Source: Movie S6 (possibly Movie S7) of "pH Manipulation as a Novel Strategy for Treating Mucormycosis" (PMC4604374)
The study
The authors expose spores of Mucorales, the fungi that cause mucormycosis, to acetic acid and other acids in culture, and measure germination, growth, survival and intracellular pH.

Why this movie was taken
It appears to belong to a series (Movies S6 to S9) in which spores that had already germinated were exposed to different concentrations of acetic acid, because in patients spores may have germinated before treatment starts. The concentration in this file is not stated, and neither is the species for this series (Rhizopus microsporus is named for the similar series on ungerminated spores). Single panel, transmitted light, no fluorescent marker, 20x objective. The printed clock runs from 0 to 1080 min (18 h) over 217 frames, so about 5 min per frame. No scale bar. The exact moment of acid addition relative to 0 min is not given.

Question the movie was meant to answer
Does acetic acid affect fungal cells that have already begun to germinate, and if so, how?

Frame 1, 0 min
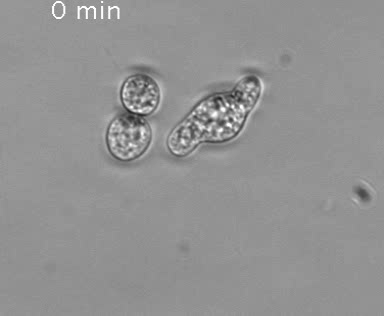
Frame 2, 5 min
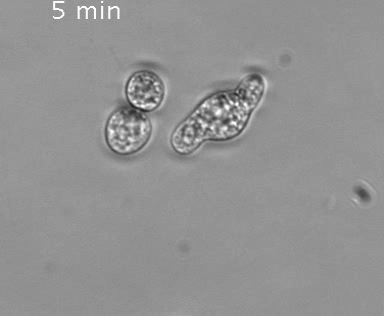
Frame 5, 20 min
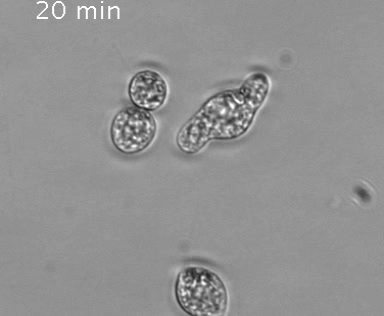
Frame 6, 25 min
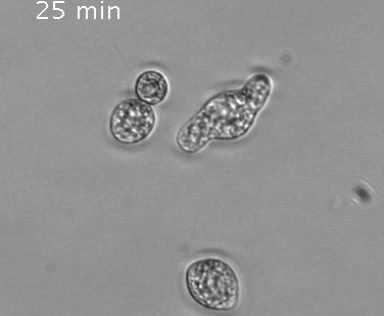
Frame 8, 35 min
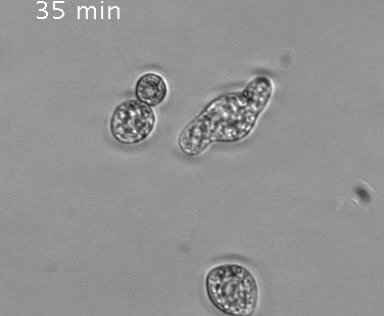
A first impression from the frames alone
Volume fails in two phases: slow loss, then an abrupt collapse at a different time in each cell. Seen in frames: the larger spore shrinks gradually from about 20 min and contracts sharply between 60 and 70 min. The germling narrows slightly and then contracts steeply from about 110 min. The smaller spore drops within one 5 min interval, with no slow phase resolved. All cells share the same medium, so one bath-wide osmotic step would not give this spread. Inference: each cell may cross its own threshold, for example when ATP supply, proton pumping and membrane ion control fail together. The slow phase could be a leak or regulated ion loss. With four cells, a true threshold is unproven.

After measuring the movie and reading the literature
Acid-treated fungal cells collapse at different times
In one movie at 0.3% acetic acid, all four mould cells lost roughly half of their estimated volume, with midpoints from about 23 to 118 minutes, but only one of the four showed a clear slow loss followed by a faster collapse.

The movie shows germinating Mucorales cells in acetic acid; its frames match the 0.3% row of Fig 8. The question was whether volume fails in two phases, slow then abrupt, at a different time in each cell. What would establish the mechanism cannot be run here: no dye, pH, ATP or pH-matched control movie exists, and only four cells are present.

Shrinkage at unlike times is seen in 4 of 4 cells. With fitted outlines, loss midpoints fall near 23, 56, 68 and 118 min. Volume proxies settle near 0.45, 0.5-0.55, 0.35 and 0.52 of the start by 200 min; no recovery is evident by eye later. A fixed debris spot kept its place and contrast, so stage or lens changes do not explain the drops.

The two-phase form holds clearly in 1 of 4. The large spore loses volume slowly from 25 to 55 min and then three to four times faster. Even there an early step at 15-25 min, when its focus changed, complicates the picture. The germling stays almost flat, losing 2% of area in 80 min before its collapse. The small spore loses about 10% and then most of the rest in one 5 min interval, contrary to the reader's 'no slow phase'. The fourth cell fits one smooth decline best. The fits favour two phases in 3 of 4, but residuals are correlated.

The same fit finds no contraction in two round spores at 0.16%, so it does not manufacture shrinkage. There, one germling of four cells darkened at 60-65 min and narrowed, while the cell touching it grew hyphae. Since the germling failed first there but last at 0.3%, stage does not predict timing. Lower-dose movies grew.

The likeliest account, untested, is that each cell loses turgor when its own acid defence fails. Touching spores with midpoints some 45 min apart argue against a single osmotic step as sole cause, though their early losses nearly coincide. Membrane rupture, regulated ion loss and acid-driven stiffening remain open. Death is not shown: the paper reports killing of spores only from 2.5%.

The paper prints stills but reports no size change. The nearest opened paper, PMC8689514, reports yeast cells shrinking at death at unlike times; acid-driven yeast shrinkage is also known. What remains new is a larger loss in four mould cells, in one movie without a replicate at this dose.

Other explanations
1. One bath-wide osmotic step as sole cause (about 5%). Against: midpoints about 23, 56, 68 and 118 min. For a shared early part: the small spore's drop (20-25 min) and the large spore's early step (15-25 min) nearly coincide. The moment of acid addition is not stated.

2. Regulated or physical shrinkage of acidified cytoplasm, a dormancy-like state (about 25%). For: acidified yeast shrink and stiffen; internal texture is stable frame to frame (mostly at or above 0.95) from about 35 min, before the large spore's later collapse. Against: only about 7% volume loss there at pH 5.5 after 30 min, versus about 45-65% here; early rolling and refocus also lower the correlation.

3. Focus or rolling changing apparent size (about 5% for the main collapses). Plausible for 0-25 min changes in the two touching spores, which visibly change focus. Against: constant debris contrast and sizes that stay low.

4. Local delay in acid reaching cells (about 5%). Touching spores have midpoints about 45 min apart, which small-molecule diffusion should not allow (inference).

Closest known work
Nearest: PMC8689514 (passages read). Single yeast cells shrink, not all at once, as they become propidium-iodide positive; reported degree of shrinkage 25-28%. Same: cell-by-cell shrinkage at unlike times. Differs: ageing stationary yeast, no acid, hourly frames, death shown by dye. Left as new: the same kind of event in Mucorales in acetic acid, about 45-65% of a volume proxy in 4 cells, with a slow-then-fast course in 1.

PMC4850707 (passages read): cytosolic acidification shrinks yeast about 7% at pH 5.5. Differs: small loss; no timed collapse per cell in passages read.

PMC4811765 (passages read): starvation volume loss about 15%; sorbate also reduces available cytoplasmic volume. Differs: population measure, yeast.

PMC3759830 (passages read): cell-to-cell variation in weak-acid resistance tied to internal pH. Differs: colony growth, not volume.

PMC3576806 (passages read): acetic-acid death review; nothing relevant on volume found.

The Mucorales search gave no paper on acid-induced shrinkage by title or opening; one search cannot prove absence.

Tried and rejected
A mask with watershed merged the touching spores. A polar edge tracer locked onto internal texture and was discarded. The first ellipse run failed in about ten frames, refitted in a check. A texture-arrest reading was not promoted, because rolling and focus change confound it. Clump area at 0.16% (11577 px at 55 min, 10813 at 140 min) mixes three cells, so the germling's narrowing there rests on the eye. No two-phase fit was run on that germling. The idea that larger or further-germinated cells hold out longer was dropped, because sm8 goes against it.

